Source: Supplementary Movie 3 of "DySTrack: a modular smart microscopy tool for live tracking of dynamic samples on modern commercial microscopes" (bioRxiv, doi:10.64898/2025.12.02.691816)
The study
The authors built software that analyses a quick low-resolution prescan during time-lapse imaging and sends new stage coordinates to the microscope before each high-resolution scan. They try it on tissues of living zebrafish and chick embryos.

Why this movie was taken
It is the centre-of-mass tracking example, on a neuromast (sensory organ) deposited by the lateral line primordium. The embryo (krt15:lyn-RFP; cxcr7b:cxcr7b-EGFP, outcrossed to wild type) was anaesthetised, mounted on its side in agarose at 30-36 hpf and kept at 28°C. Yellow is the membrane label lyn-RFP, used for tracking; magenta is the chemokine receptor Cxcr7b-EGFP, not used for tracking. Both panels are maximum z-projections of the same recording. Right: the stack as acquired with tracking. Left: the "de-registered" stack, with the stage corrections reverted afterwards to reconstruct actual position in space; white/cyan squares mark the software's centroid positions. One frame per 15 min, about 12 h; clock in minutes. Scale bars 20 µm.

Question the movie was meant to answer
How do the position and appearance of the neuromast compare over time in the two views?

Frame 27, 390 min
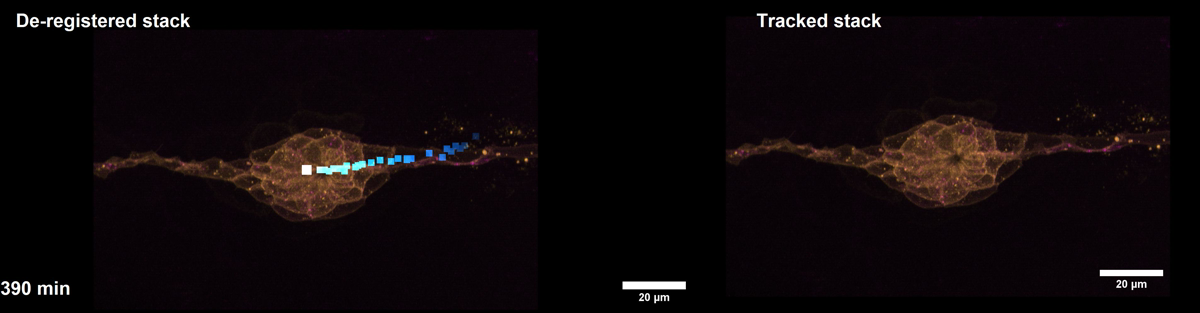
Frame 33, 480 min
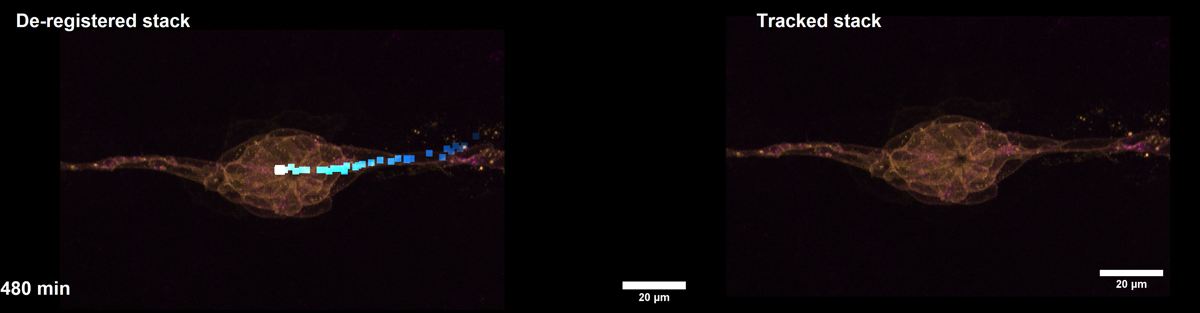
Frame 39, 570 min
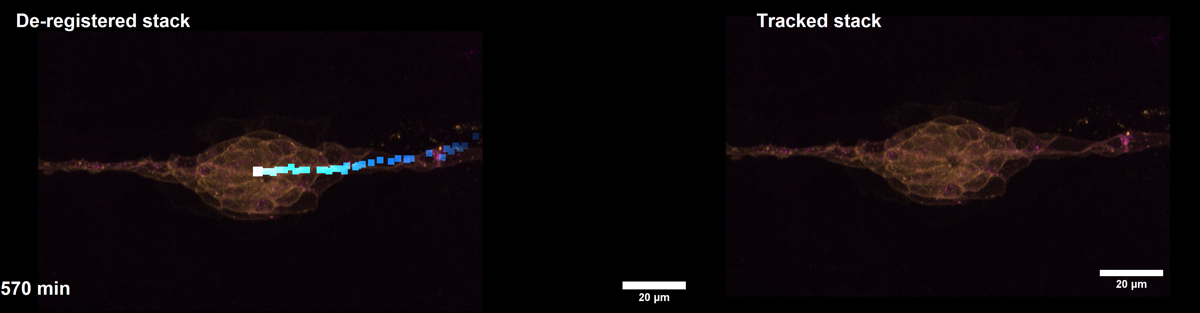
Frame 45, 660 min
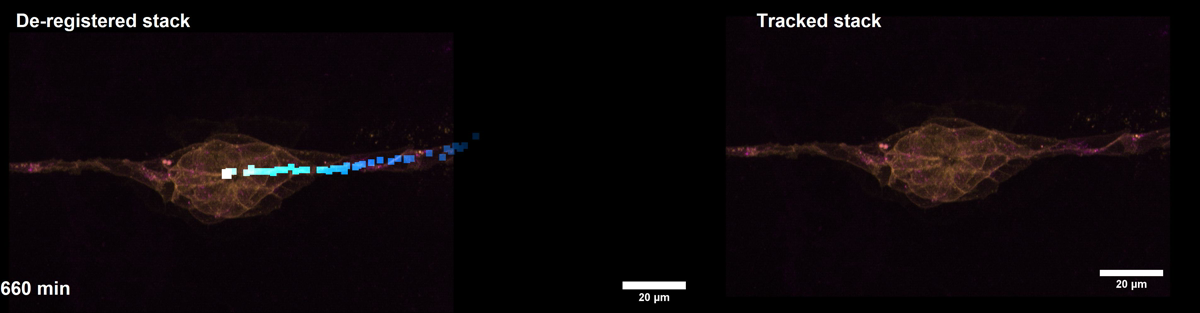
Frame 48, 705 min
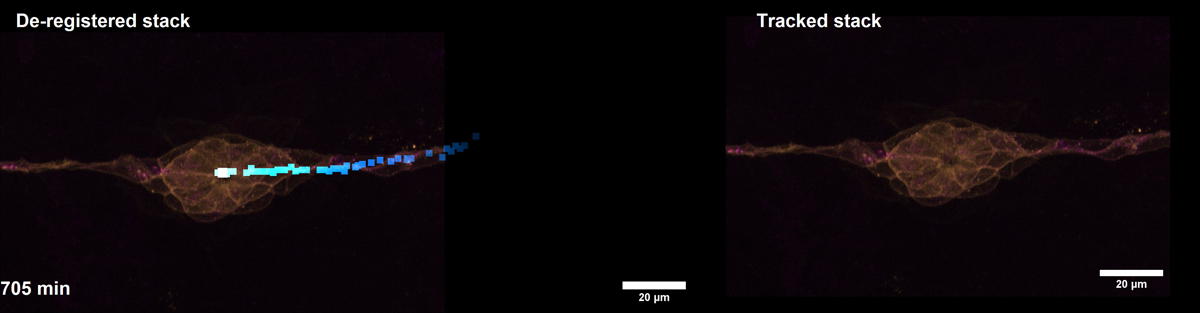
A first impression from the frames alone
A moving cloud of fine lyn-RFP puncta tracks along the strand to the organ and disappears. Seen: an elongated cloud, absent one frame earlier, lies against the strand at 480 min. A brighter body is with it at 495 min. A similar body and cloud are near the organ at 510 min, puncta line the organ's edge at 540 min, and they are gone by 555 min. Known: larval macrophages crawl on interneuromast cells at 0.2-2 µm/min (PMC9285731, cited in the notes), which fits the up to 29 µm step in 15 min. Inference: an unlabelled cell loaded with lateral-line or skin membrane uses the strand as a track. Its cargo lacks obvious Cxcr7b-EGFP, unlike the later bodies, so either the source or the acidification history may differ.

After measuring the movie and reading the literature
A speckled, probably scavenging cell passes a fish sense organ
In one fish embryo, a loose cluster of red membrane specks with one bright particle appears beside the cell strand next to a developing sense organ, turns up at the organ's edge an hour later and is gone, perhaps inside an unlabelled scavenger cell that was not itself seen.

A developing neuromast is joined to its neighbours by thin strands of interneuromast cells. About 8 h into this recording, a loose group of RFP-positive specks appears against the lower edge of the right-hand strand. It is real: beyond the strand edge there are 0 specks at 465 min, then 8, 3 and 9 at 480, 495 and 510 min, and empty background gives none in 25 of 25 frames. The group is a stripe in the first two frames, a patch beside the strand in the third, and a fringe on the organ's flank at 540 min. By 555 min it is gone. This is one event in one embryo.

The claim that one cloud travels to the organ is weaker. At 525 min, a frame missing from the first reader's sheets, there are no specks beyond the strand edge, and the accompanying bright particle is found nowhere in the field. The specks first shift away from the organ, while the particle shifts toward it. A similar particle is present in 4 of the 6 frames; if it is one object, it moves about 9, 29 and 5 µm between sightings, at least 1.9 µm/min at its fastest. Seen: labelled material appears, is found in new places and disappears. Untested: whether it is one cell, what cell, and whether it touches the strand.

The best guess is a passing unlabelled phagocyte, probably a macrophage, loaded with membrane debris (inference, about 60%). A meal was nearby: at the start this strand is surrounded by round RFP bodies that dwindle over hours. Two or more cells joined by eye is the main rival (about 22%). Deciding needs a macrophage marker, label-free siblings and faster imaging; none exists here.

The specks and particle have little Cxcr7b-EGFP signal, unlike larger bodies seen left of the organ after 600 min (blue/green 0.42-0.62 versus 0.83-1.30). But stationary speckled clouds above the strand have the same colour (0.47-0.63), and acidified debris is expected to lose EGFP. A different source is not supported.

A speculative extra, pick-up of a particle that had rested on the strand in frames 24-31, rests on one candidate at the field edge.

The paper uses the movie only to show stabilisation; its text, supplement, Fig. 1 and Fig. 2 do not comment on this. Fig. 1e shows similar static specks. Movies 1 and 2 carry another label and cannot test it. Macrophages crawling on interneuromast cells and taking up neuromast material are already published (PMC9285731), so only the younger, uninjured setting is left as new. Interest is low.

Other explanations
1. Two or more debris-loaded cells or separate events joined by eye (about 22%). For: empty frame 36, backward step 33-34. Against: similar body in 4 frames (G 170-206, half-maximum area 4-7 px).
2. Other motile cell (neutrophil, metaphocyte, glial or pigment-lineage cell) with debris or autofluorescence (about 12%). For: no marker, no label-free control. Against: same colour as other lyn-RFP puncta; PTU suppresses melanin but does not exclude autofluorescence.
3. Skin-cell endosomes entering view by drift or z change (about 5%). For: stationary clouds above and below the strand, possibly in skin cells; z lost. Against: those clouds persist in place while this one comes and goes in 15 min.
4. Strand blebs, migrasome-like fragments or artefact (about 1%). Against: relocation; empty background gives 0 peaks in 25 of 25 frames.

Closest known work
Nearest: PMC9285731 (opened). mpeg1 macrophages crawl on interneuromast cells, more than half at 0.2-2 µm/min in metronidazole-treated larvae, engulf injured neuromast material, and visit the second primordium's path in development. Same: place, speed, uptake. Differs: mostly injured larvae from 3 dpf, with a marker. Left as new: only a younger, uninjured-by-design embryo, one event, no marker.
PMC7820375 (opened): uninjured posterior neuromasts have 1-2 macrophages within 25 µm; debris uptake after neomycin. Differs: fixed larvae, ototoxin.
PMC13522565 (opened): zebrafish surface epithelium engulfs apoptotic targets; precedent only for the stationary clouds, at blastula/gastrula stage.
PMC7237208 (abstract only): mpeg1+ metaphocytes in skin, a rival identity.

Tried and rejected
Whole-region counts were swamped by strand membrane. Tissue-masked counts show the event weakly (0-10 puncta). Fixed windows pick up the shifting strand: 12-13 peaks in frames 42-43 without a cloud, so edge-relative counts were run; they cut frame 33 from 21 to 8 and frame 34 from 10 to 3. Bleaching and display scaling: neuromast brightness falls slowly in frames 33-38, blue/green steady at 0.60-0.62. Focus: sharpness falls smoothly, so frame 36 is not simply blurred. Hiding of the body over the organ in frame 36: tested, not found. Apical-hole landmark failed in frames 37 and 42; not used.

